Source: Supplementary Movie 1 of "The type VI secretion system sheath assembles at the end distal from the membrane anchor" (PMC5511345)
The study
The authors use live fluorescence microscopy of Vibrio cholerae exposed to the cell wall synthesis inhibitor ampicillin to study the type VI secretion system (T6SS), a contractile machine that delivers proteins into neighbouring cells, and ask how its long sheath is built.

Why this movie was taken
It follows the same cells through ampicillin exposure. Cells were grown to OD 0.8 and imaged on a 1% agarose LB pad containing 500 µg/ml ampicillin. They carry VipA-msfGFP (green, a sheath subunit, both soluble and in sheaths) and ClpV-mCherry2 (red, the ATPase that acts on contracted sheaths). Large left panel: merge of phase contrast, green and red. Small right panels, in grey scale: VipA (top) and ClpV (bottom). Five separate 90 min series play one after another, numbered in yellow at the top right of the merge; the clock (hh:mm) runs from 00:00 to 01:30 in each. One frame per min. The field of view is 20 x 20 µm; there is no scale bar in the frames shown.

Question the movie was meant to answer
What happens to cell shape and to the VipA and ClpV signals over 90 min in ampicillin?

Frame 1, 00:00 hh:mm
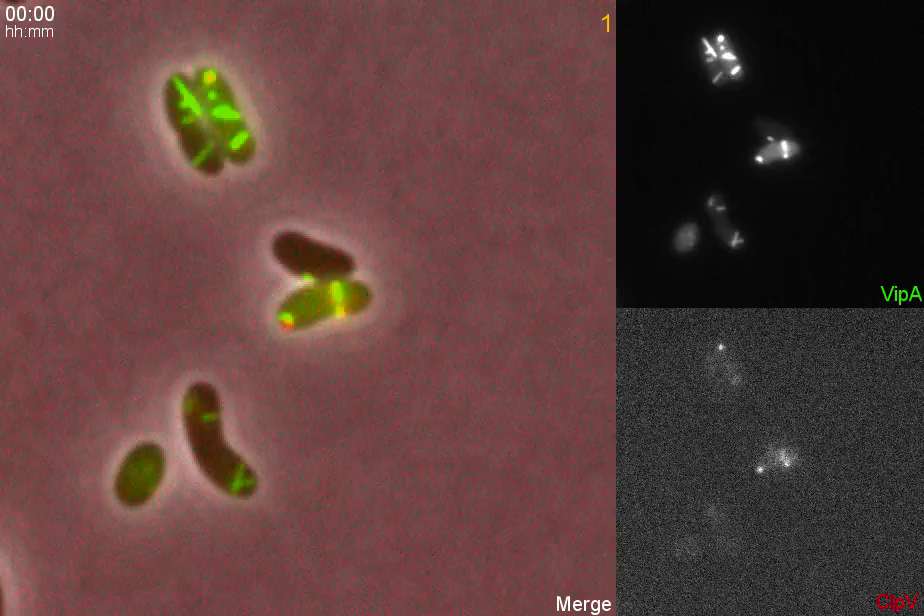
These Vibrio cholerae cells still have the shape their walls give them, straight or curved rods and one short oval cell, and most are already running T6SS. From other work, each machine starts at a membrane complex and baseplate in the envelope, and VipA/VipB subunits then polymerise around an Hcp tube across the cytoplasm. The sheath contracts within milliseconds and drives the tube outward. ClpV recognises the contracted form and disassembles it, returning subunits for reuse.

VipA marks several stages here: bright rods lie across or obliquely in the cells, many reaching about one cell width, over a diffuse soluble pool. ClpV is concentrated at only a few spots, at one pole in the upper pair and at a pole and beside the transverse sheath in the bright middle cell. Those VipA structures are probably contracted and being dismantled, while sheaths without ClpV are probably extended. The cells differ: the oval one has mainly diffuse VipA, and the upper middle one has almost none.

Ampicillin blocks peptidoglycan cross-linking, so continued growth should weaken the wall that sets cell shape and width. Because sheaths span the cytoplasm, the experiment can probe whether cell dimensions limit their length. No drug effect is evident yet.

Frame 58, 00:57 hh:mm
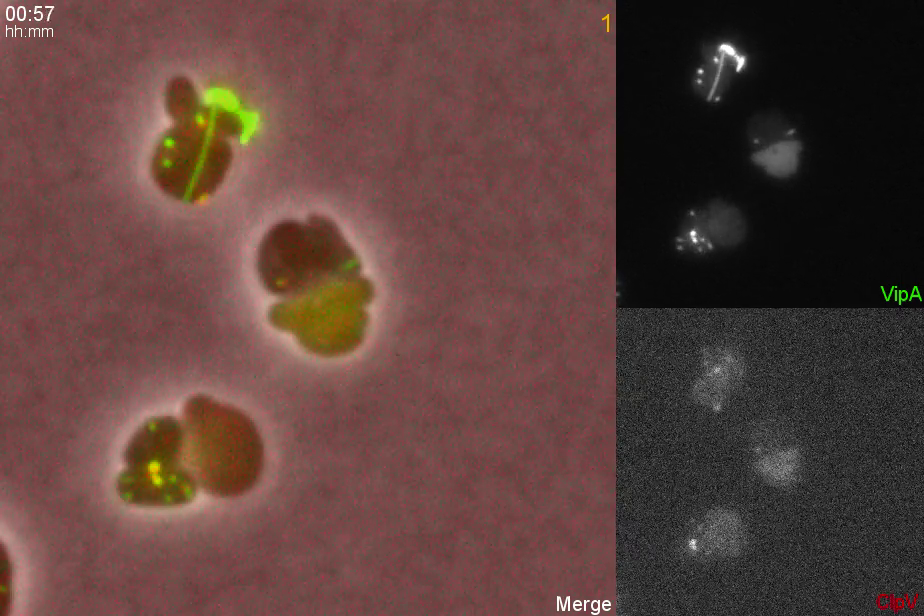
Ampicillin has now uncoupled growth from shape. The cells elongated as rods, then wall failure appeared locally: a bleb on the upper pair at 00:24, a bulge on the upper middle cell at 00:30, and swelling in the rest by 00:48. Turgor probably pushes membrane through weak spots while surviving wall still restrains the rest, hence the lobes before rounding.

T6SS keeps working in these weakened cells. The bright middle cell lost its sheaths from 00:16 to 00:20, then ran repeated rounds in which VipA structures became ClpV-bound (00:26, 00:36, 00:43), consistent with recycling of subunits; it is diffuse again now. In the upper group, thin VipA sheaths grew from 00:52, and one about 3 µm long now spans the swollen body, far beyond the original cell width. With no ClpV along it, it is probably extended, suggesting that polymerisation continues until the far side is met, where TagA is known to stop it (PMC6745524). The lower left cell instead holds many short foci, only some with ClpV.

The upper right cell lysed between 00:55 and 00:56: its swollen, ClpV-rich body vanished within one frame, leaving bright VipA masses that lost most of their ClpV. The lower right cell ballooned from about 00:46, sheathless since its last ClpV-bound structure faded at 00:42.

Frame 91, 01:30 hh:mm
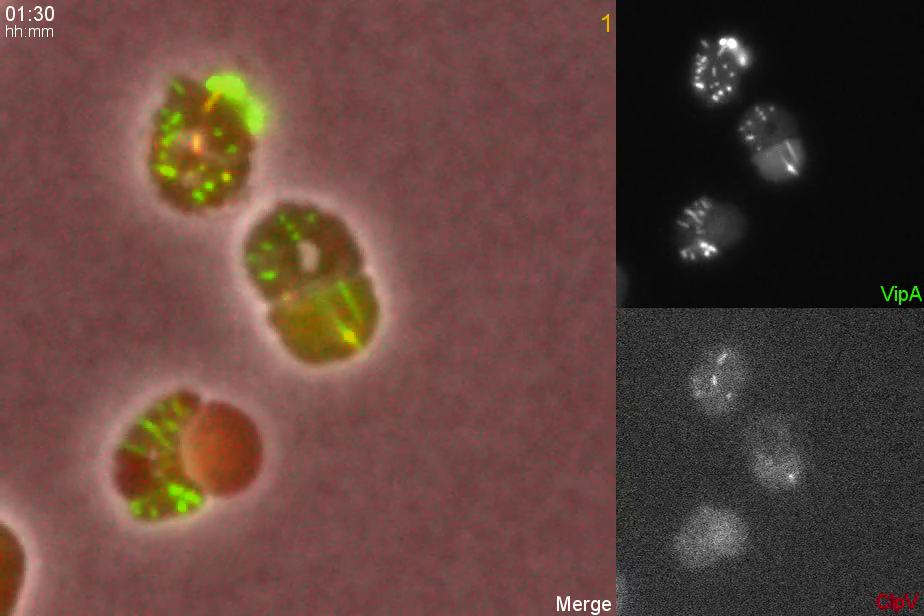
The T6SS keeps cycling as the walls fail, so ampicillin has removed the constraint on shape without stopping sheath turnover. In the top cell the long VipA sheath gave way within a minute to a short ClpV-bound structure at 00:58, as expected if it contracted. The same sequence recurred: another long, ClpV-free sheath at 01:07 was replaced by ClpV-bound pieces at 01:08, and further sheaths from 01:11 and 01:18 became ClpV-bound at 01:16 and 01:23. The lower middle cell went from diffuse VipA to sheaths up to about 2.5 µm; one that stood from 01:24 to 01:28 left ClpV-bound pieces at 01:29. A bright VipA body near its envelope repeatedly carries ClpV, so it may be a site of repeated firing.

The masses left by the lysed cell stay bright and almost unchanged, so VipA polymer probably persists once ClpV and energy are gone. Short VipA structures also multiply, mostly near the periphery, and in the upper middle cell from 01:13, just as pale regions appear. Most lack ClpV, so they may be short or obliquely viewed extended sheaths, or stalled assemblies.

The lobes have largely merged. The lower right cell is nearly spherical and sheathless despite strong diffuse ClpV, so size alone does not trigger assembly. The pale region may be condensed periplasm, described in V. cholerae spheres (PMC4401780), or a vacuole.

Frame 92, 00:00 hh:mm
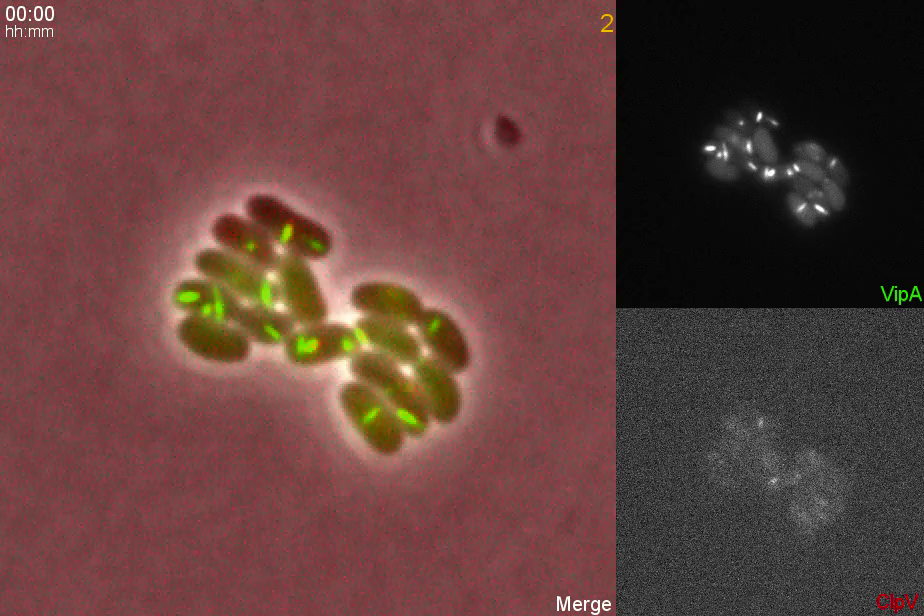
These are different cells at the start of a second series, not a recovery from swelling. With their walls still intact, the Vibrio cholerae cells are rods roughly 1 µm wide and 2 to 3 µm long, packed side by side in two touching clusters.

Their T6SS is already active but unsynchronised. Several cells hold VipA sheaths about 1 µm long or less, while others have only diffuse VipA, probably a subunit pool between assembly rounds. The two uppermost rods have structures but little diffuse VipA, which could reflect subunits tied up in sheaths or simply lower expression. ClpV is clearly concentrated at only two places, on a sheath in the top cell and beside the bright VipA mass in the cell linking the clusters. These are probably contracted sheaths being dismantled; most others are probably extended.

This gives a second baseline for sheath length at normal cell width. Crowding may also influence where weakened walls can bulge.

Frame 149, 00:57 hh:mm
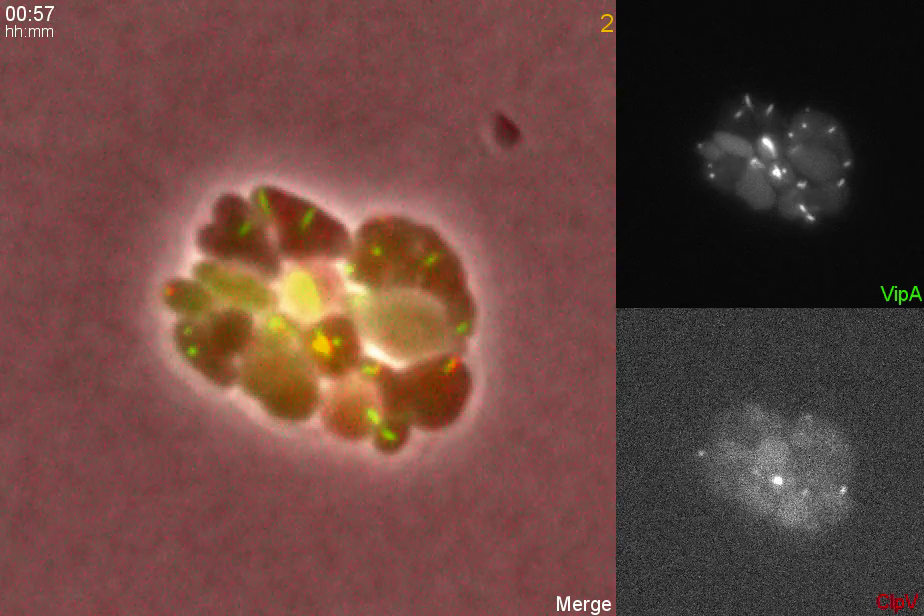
Ampicillin is again breaking shape control cell by cell, while T6SS assembly continues. In the right cluster a bleb emerged at 00:14 near the junction of two end-to-end rods and was a round bulge within two minutes, but the two uppermost cells kept their rod shape until about 00:47, then became lobed or wedge-shaped. Swelling has pressed the two clusters into one mass, so neighbours probably mould the weakened cells.

Some sheaths outgrew the normal cell width. In the right cluster, a VipA focus at a pole at 00:26 had become a sheath of about 1.9 µm by 00:27 and about 3.2 µm by 00:28. It then curved across the outlines of two adjacent bodies, so these probably share one cytoplasm. It stood ClpV-free until 00:30; at 00:31 a ClpV-bound rod of about 1.8 µm lay along part of its path, close to the halving known for contraction (PMC4632598). Length is not uniform, though: most structures now are short.

The uppermost cells' diffuse VipA rose slightly while their sheaths were absent around 00:19 to 00:25, favouring subunit exchange over low expression alone.

In the central dark cell, ClpV coincides with a compact VipA mass, probably contracted sheath. The pale, VipA-bright body above it could be a failing cell or one squeezed out of plane.

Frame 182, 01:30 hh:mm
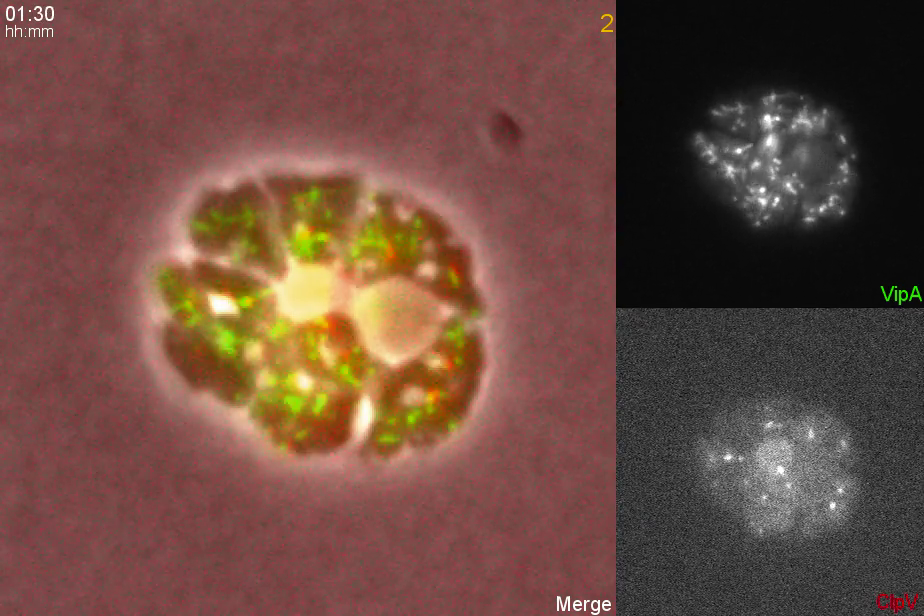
Ampicillin-treated cells now hold much of their VipA in many small T6SS structures, while their walls keep giving way. Lobes have merged and neighbours press into a rounded, wedge-like mass. The lower middle and left cells had mostly diffuse VipA at 00:57 but are now crowded with foci and short sheaths, through recruitment of soluble subunits, new synthesis or both.

Long sheaths still form and fire. In the upper right cell, two sheaths, one over 3 µm long, crossed the body at 01:05; at 01:06 shorter ClpV-bound pieces stood in their place, the larger about 1.5 µm, as expected after contraction. A sheath along the border of the left and lower middle cells became ClpV-bound at 01:07, and one of about 3 µm in the lower right cell by 01:10. Another of similar length spanned the lower middle cell at 01:25 and had broken into ClpV-associated pieces by 01:27. Most foci lack ClpV, so they may be short extended sheaths, end-on views or stalled assemblies.

Pale compartments, possibly condensed periplasm or vacuoles, appeared in several cells. The lower pale body vanished between 01:12 and 01:13, probably by lysis, and its neighbours filled the space. The two other large pale bodies persist with diffuse signal, weakening the idea of imminent failure.

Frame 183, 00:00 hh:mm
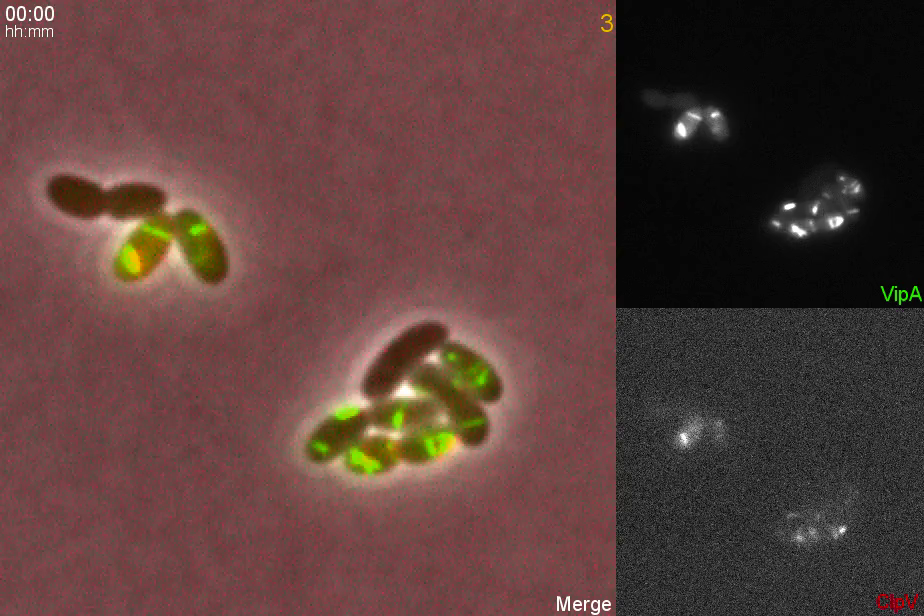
This third series starts with new, untreated-looking Vibrio cholerae: the cells are rods about 1.2 µm wide and mostly 2 to 3 µm long, in one group of four and one tight cluster, with no bulges yet. Two upper cells still touch end to end, probably after a recent division.

One cell of the group appears to hold two stages of the T6SS cycle at once. A thin VipA sheath spans its full width near one end without ClpV, so it is probably extended, while a thicker, brighter VipA body near the other pole coincides with the strongest ClpV signal, probably a contracted sheath being dismantled. Machines in the same cytoplasm therefore need not fire together.

The end-to-end pair and the long rod topping the cluster have only faint diffuse VipA and no sheaths, so they probably contain few subunits. Most other clustered cells carry short sheaths, with ClpV foci in only a few, giving another baseline in which sheaths reach about one cell width at most.

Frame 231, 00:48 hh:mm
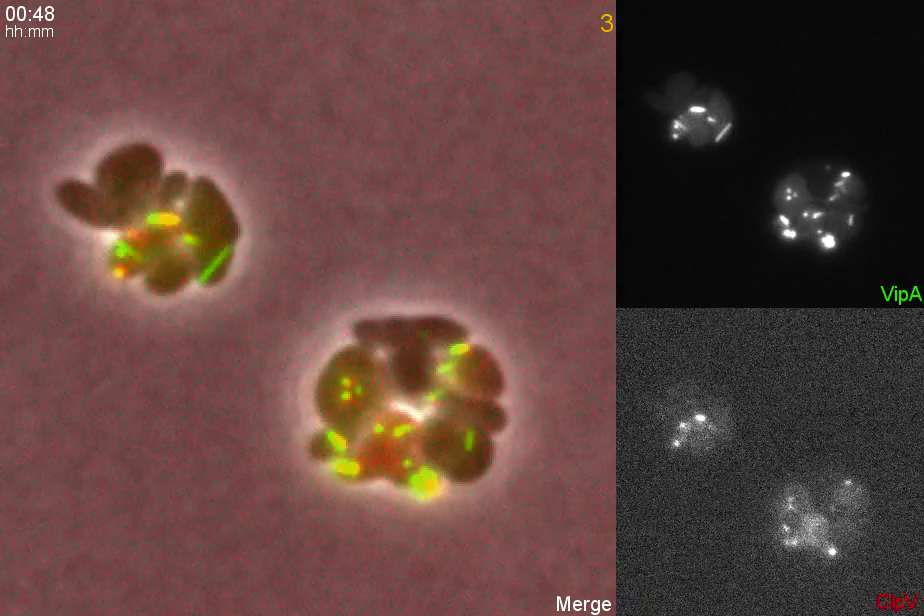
Ampicillin is again separating growth from shape, with each wall failing at its own weak spot while T6SS keeps cycling. The first round bulge emerged from the cluster beneath its topmost rod by 00:16 and kept swelling. That rod and the end-to-end pair held their shape until about 00:33, then failed within some 15 minutes. The rod now bulges from its middle and the pair, from 00:34, at its junction, where wall synthesis for division was probably concentrated; blebs in V. cholerae usually start at midcell (PMC4401780).

The dim pair is not T6SS-silent: a thin sheath crossed its left half at 00:41 to 00:42 and was gone by 00:44, so a small subunit pool can still build a machine. In the right cell of the upper group, two thin, ClpV-free sheaths stood at 00:32, only short pieces remained at 00:40, one with ClpV at the pole, and a new oblique sheath of about 1.5 µm is there now, consistent with reassembly after recycling. Its neighbour's thick, ClpV-bound structure is probably contracted sheath.

The lower central cell shows strong diffuse ClpV, through accumulation or greater thickness. The VipA mass beside it has persisted with fluctuating ClpV, so it may be an aggregate or a site of repeated assembly.

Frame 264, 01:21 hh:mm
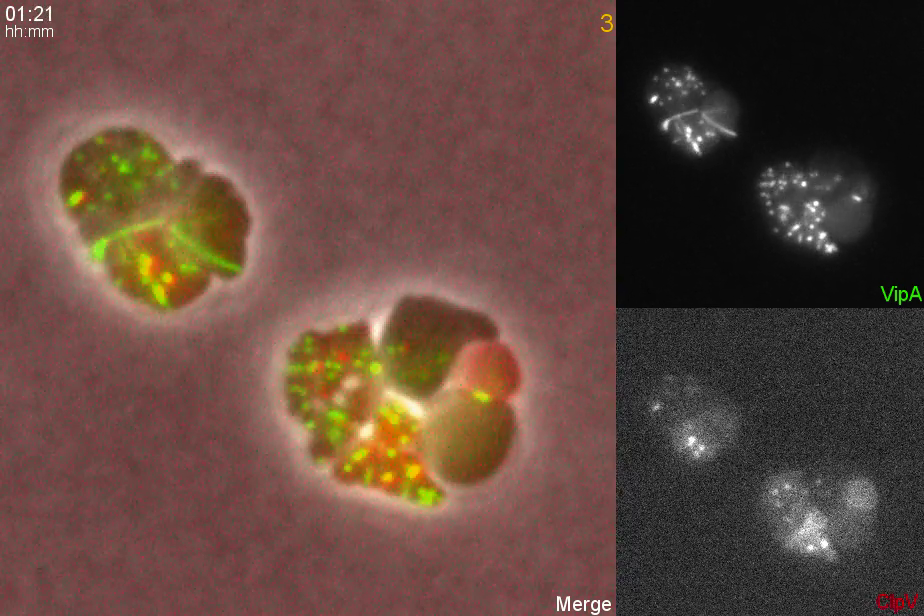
The swollen cells now show two T6SS patterns, a few long sheaths or many short structures. In the upper group, a VipA sheath of about 2.6 µm in the lower cell at 00:59 became a thicker ClpV-bound body of about 1.6 µm at 01:00. In the right cell, one of about 3 µm at 01:10 became a ClpV-bound rod of about 1.5 µm at 01:11. Both are close to the halving known for contraction (PMC4632598). By contrast, an oblique, ClpV-free sheath near the right cell's outer edge has stood in place from 01:05 until now, about 16 minutes, lengthening to roughly 2.5 µm, unless it was replaced between frames. The lower cell's thick, bent, ClpV-bound structure at 01:16 was probably contracted sheath; a sheath over 2 µm long now lies along its border.

The former end-to-end pair, now one rounded outline, built a thin sheath at 01:02 and has filled with foci since 01:05.

In the cluster, the left cell's foci multiplied as its outline became scalloped, perhaps through membrane deformation. The lower right cell became smooth and sheathless by 01:07 and has paled gradually since, while keeping its diffuse VipA, so it has lost density and assembly without complete lysis. A small cell above it had begun paling around 00:50 and holds strong diffuse ClpV.

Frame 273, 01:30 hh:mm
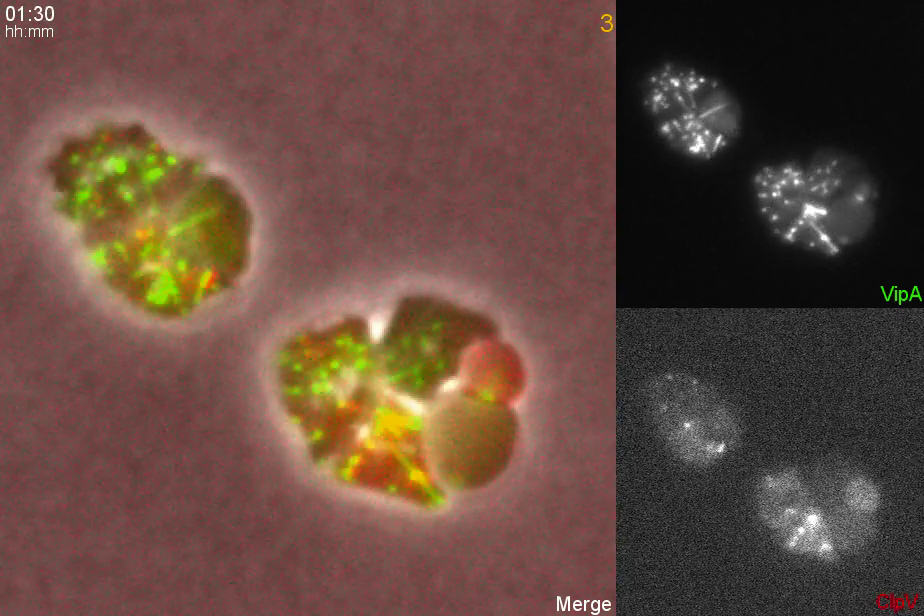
The swollen cells are still firing and rebuilding T6SS as the third series ends. In the right cell of the upper group, the oblique, ClpV-free VipA sheath lasted until 01:28; at 01:29 a short, bright VipA body stood near its outer end, and now that is gone too, as expected after contraction and disassembly. If it was one structure, it stayed extended for about 23 minutes, far beyond the tens of seconds in which assembly and disassembly usually run (PMC4632598). A second sheath was clear beside it by 01:24 and remains, so neighbouring machines need not fire together.

The sheath along the lower cell's border picked up ClpV at 01:23 and was gone by 01:24. More ClpV-bound rods followed in that cell at 01:27 and now, probably contracted sheaths.

In the cluster, the top cell gained VipA foci and briefly a longer sheath at 01:28. The lower central cell shifted from scattered foci to a ClpV-rich VipA mass and elongated structures, consistent with ongoing disassembly. The pale, smooth cell stays sheathless, supporting loss of assembly. The former pair's outline is now scalloped, like the left cell's.

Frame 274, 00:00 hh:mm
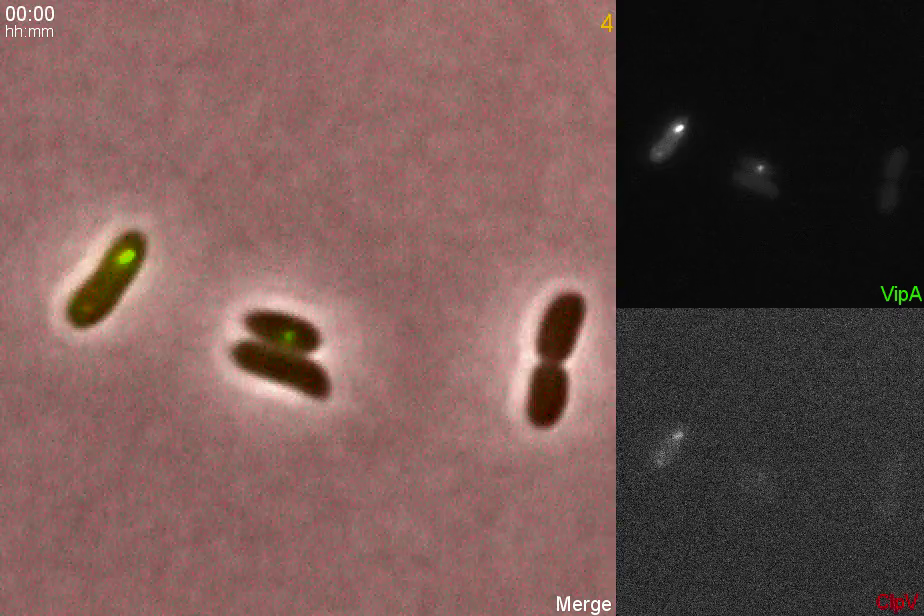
This fourth series begins with a new set of Vibrio cholerae whose walls still hold a rod shape, and their T6SS is much quieter than at the other starts. The cells are about 1.1 µm wide and roughly 2.3 to 3.8 µm long: a lone rod, two lying side by side, and an end-to-end pair so deeply pinched that it is probably finishing division.

Only two cells hold a clear VipA structure. The lone rod has a compact, bright body near one pole that coincides with the strongest ClpV signal, probably contracted sheath being dismantled, over a diffuse VipA pool. The smaller side-by-side cell has one focus without detectable ClpV, perhaps a short or end-on extended sheath. Its neighbour and the dividing pair show only faint, diffuse VipA.

The third series showed that such dim cells can later fill with structures, so low VipA now need not predict inactivity. The wide spacing should also let walls fail with little moulding by neighbours.

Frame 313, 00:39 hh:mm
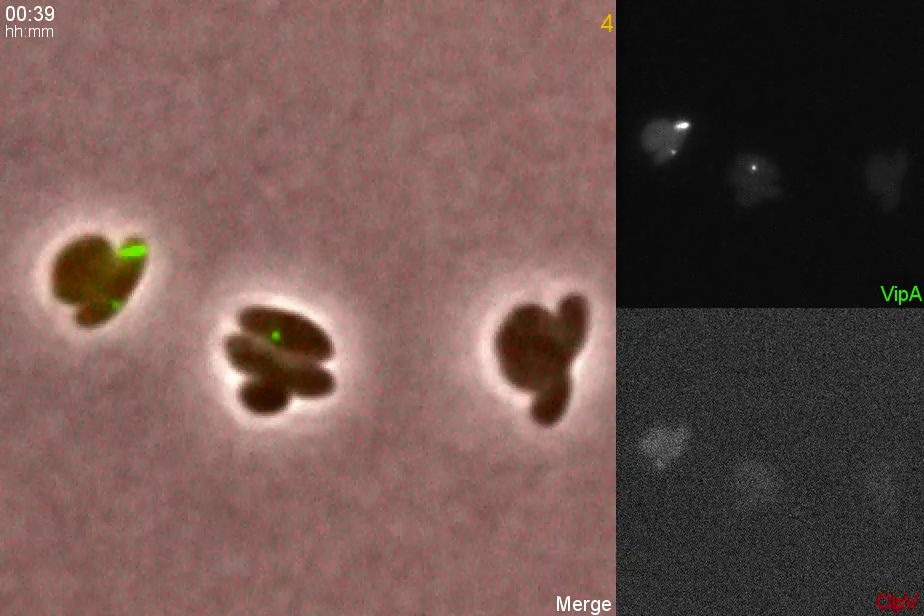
Ampicillin has made three of the walls fail near their middles, without any neighbour pressing there, which fits midcell as the usual starting point in V. cholerae (PMC4401780). A bleb at the pair's junction appeared at 00:14 and one on the lone rod at about 00:16; the long side-by-side cell followed at about 00:33. The pair's bulge now seems to join both halves, so division probably stalled before they separated. The smaller side-by-side cell has only elongated and widened.

T6SS kept cycling in the lone rod: two transverse sheaths stood at 00:13, then a thick ClpV-bound body at 00:26, probably contracted sheath, and a sheath of about 1.5 µm at 00:33. A bright sheath near one old pole now lacks clear ClpV. No sheath is clear in its bulge yet.

The smaller cell went through a full round from a small pool: a ClpV-free sheath of about 1.2 µm crossed one end at 00:35 to 00:36, a ClpV-bound piece of about 0.65 µm followed at 00:37, and a new focus has formed now. The pair remains sheathless despite swelling.

